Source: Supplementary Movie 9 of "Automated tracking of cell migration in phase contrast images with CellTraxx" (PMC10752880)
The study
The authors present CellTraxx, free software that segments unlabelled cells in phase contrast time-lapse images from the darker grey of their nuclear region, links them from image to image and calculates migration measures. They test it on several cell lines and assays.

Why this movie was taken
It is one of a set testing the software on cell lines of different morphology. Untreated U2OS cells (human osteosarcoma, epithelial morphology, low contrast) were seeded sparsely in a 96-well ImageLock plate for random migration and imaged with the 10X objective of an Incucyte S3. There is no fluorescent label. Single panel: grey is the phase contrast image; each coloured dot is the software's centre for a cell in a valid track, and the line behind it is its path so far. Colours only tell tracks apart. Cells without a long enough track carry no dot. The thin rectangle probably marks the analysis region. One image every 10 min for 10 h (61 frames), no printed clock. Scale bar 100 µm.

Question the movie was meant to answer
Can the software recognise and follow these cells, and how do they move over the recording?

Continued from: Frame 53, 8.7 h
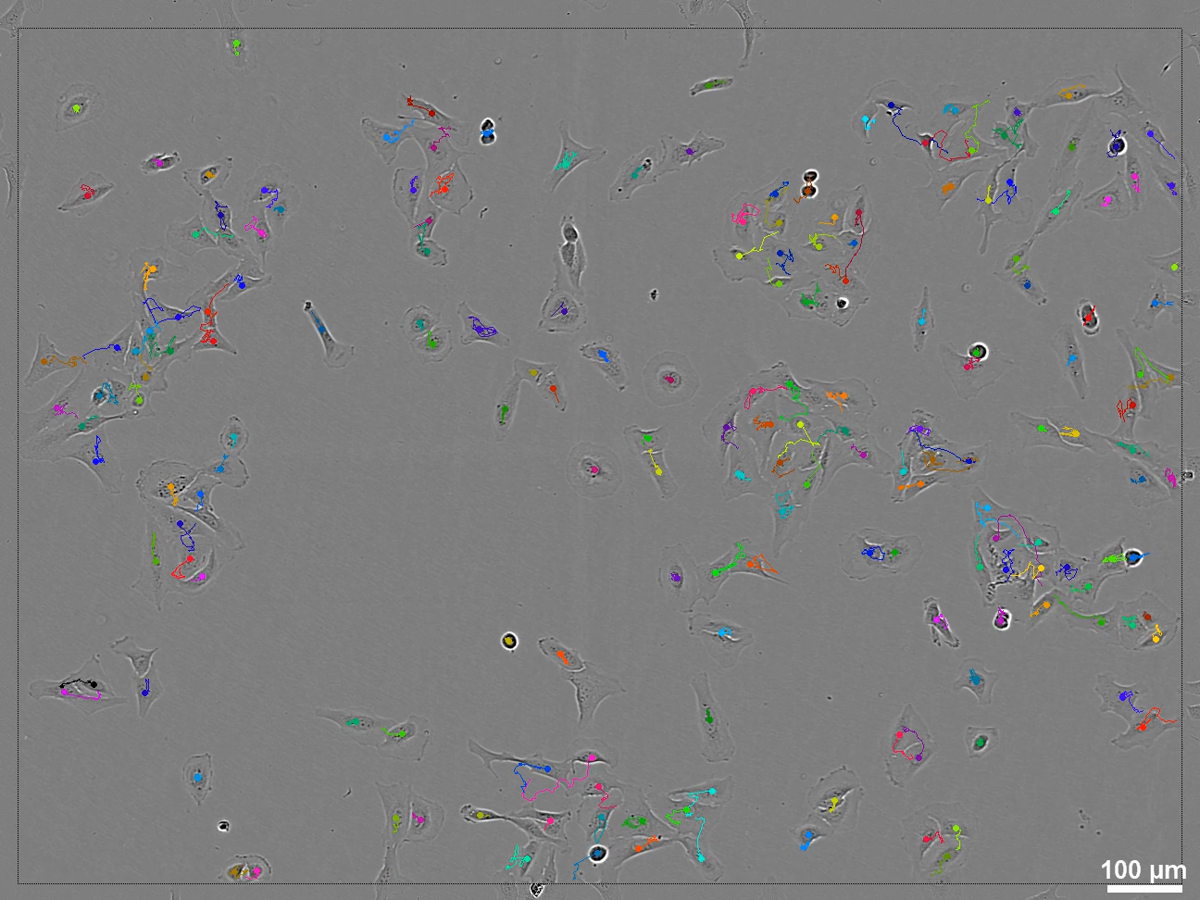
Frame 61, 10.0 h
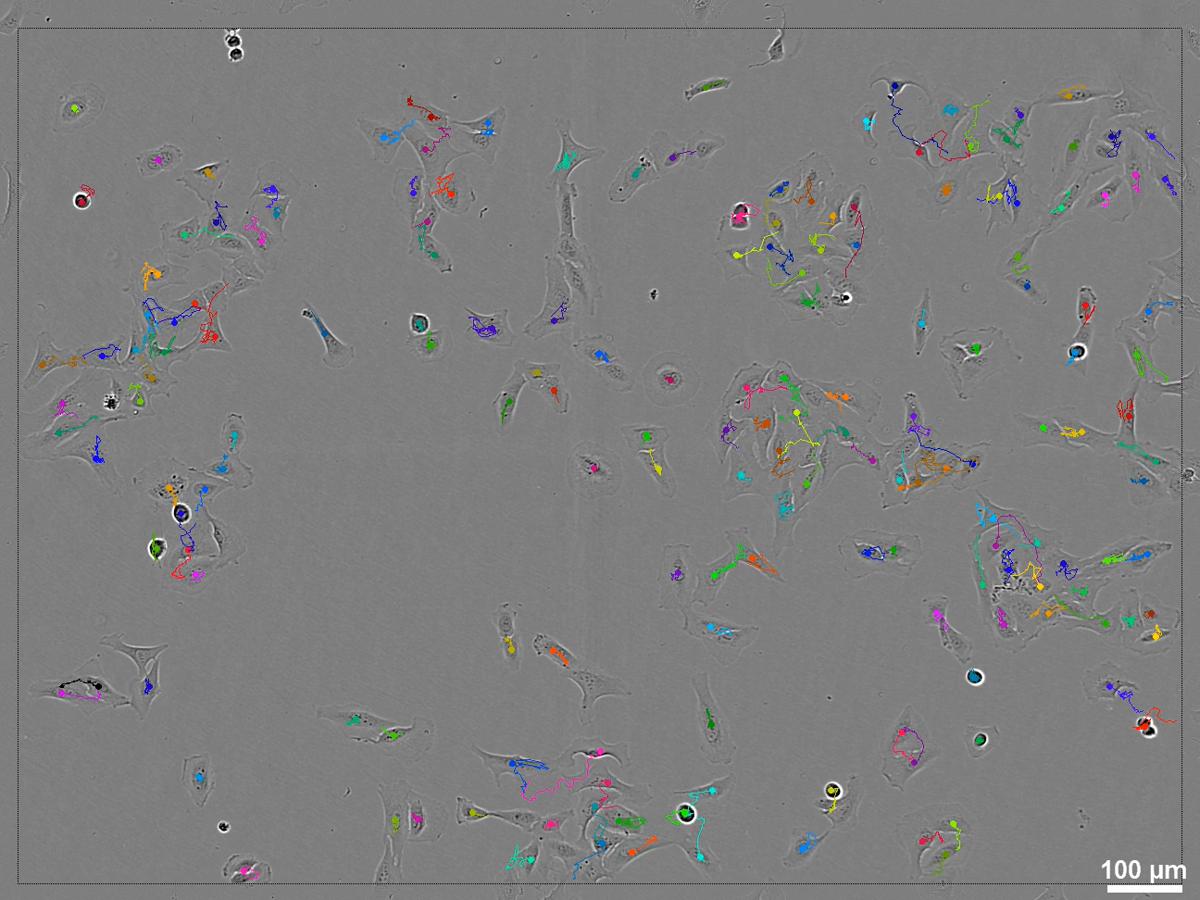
Cells are still moving through division without a block: those round at 8.7 h have cleaved and are spreading, while about eight others are round and uncleaved at 10.0 h. One cell in the lower right-hand group is round at 8.8 h, cleaved by 9.2 h and flat by 9.5 h. An isolated spindle-shaped cell on the right, round by 9.3 h, still has not divided, so variable timing persists.

Death also occurs: the granular cell in the left-hand group that was contracting at 8.7 h is a bright ball by 8.8 h and bulges irregularly from 9.0 h; by 9.5 h it is a cluster of dark granules and has lost its centre. It never cleaves, which suggests apoptotic blebbing and fragmentation rather than mitosis.

At the upper right-hand group's edge, one cell advances about 25 µm outward behind a broad front, probably a lamellipodium biased away from its neighbours. Most interphase cells barely move. The software follows them and many round and cleaving cells, but daughters are slower to be recognised: the newly cleaved pair at upper left has no centre, nor do flattened cells in the central chain whose last division was at 8.5 h.

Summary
U2OS cells alternate between spread interphase, when they can crawl, and rounded mitosis, when they largely let go of the substrate. Actin-driven protrusion, integrin adhesion and myosin contraction are the known machinery, though none is labelled here. At 0 h the cells are sparse, partly in islands. By 0.8 h the first bright round cell is cleaving, and about 60 divisions can be counted, across islands and open areas. They are sparse at first, about six by 2.7 h, and densest from 7.7 to 8.7 h, about fifteen; recovery after plating or partial synchrony could explain this. Many cells round and cleave within 20 to 40 min, a few take about 1.3 h, and daughters usually flatten within half an hour. A cluster of about eight round cells at 7.7 h nearly all divided by 8.7 h, so there was no block. At least two cells probably died: one at lower left shrank at 6.3 h and never recovered, and one in the left-hand group contracted at about 8.8 h and broke up. Isolated interphase cells mostly stayed put. The longer paths arose in or beside groups, such as the upper right-hand cell, which ended roughly 110 µm from its start by 10.0 h.

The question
Partly answered. The software recognises most spread cells despite their low contrast and holds roughly two thirds of its starting centres, including isolated ones, from 0 to 10.0 h; it also marks many round and cleaving cells. It is weakest at shape changes, close contacts and new daughters: the contracted cell near the top loses its centre at 4.0 h and its daughters regain one each only at 5.7 h, and the newly cleaved pair at upper left has none at 10.0 h, although late cells may simply lack a long enough track. Movement is slow, local and uneven: the tracked centres typically end about 9 µm from their start over 2.7 h, at about 12 µm/h along the path, against about 30 µm/h for HT1080 and RPE1 cells in the companion movies. Possible identity swaps and recoil during rounding inflate some paths. Without manual tracks, accuracy cannot be judged.

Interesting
1. Cells in groups travel farther than isolated ones, at least early: about 17 against 5 µm over the first 2.7 h, but 7 against 5 µm after 7.7 h, no clear difference. Contact may polarise protrusion, as in contact inhibition of locomotion, where Rac1 is lost at the contact and active at the free edge (PMC4761371), or division and crowding may push neighbours. I am fairly sure of the early pattern, less of the cause. Labelled nuclei would exclude swaps; comparing plating densities, with Rac or cadherin perturbed, would test the mechanism.

2. Time from rounding to cleavage varies, from about 20 to 30 min to 1.3 h. Slow cells may have delayed chromosome attachment; in other work 18% of control U2OS cells left mitosis with lagging or misaligned chromosomes (PMC2408436). I am confident of the variation at 10 min sampling, but the cause is a guess. Histone and kinetochore imaging, with and without a checkpoint inhibitor, would test it.

3. Some sisters stay together: the pair born near the centre by 0.8 h, and the pair just below and to its right, are still adjacent at 10.0 h, whereas the sisters near the top separate. Islands may therefore be partly clonal. I am fairly sure of these pairs, not of the islands. Multicolour lineage labelling from single cells would test it.

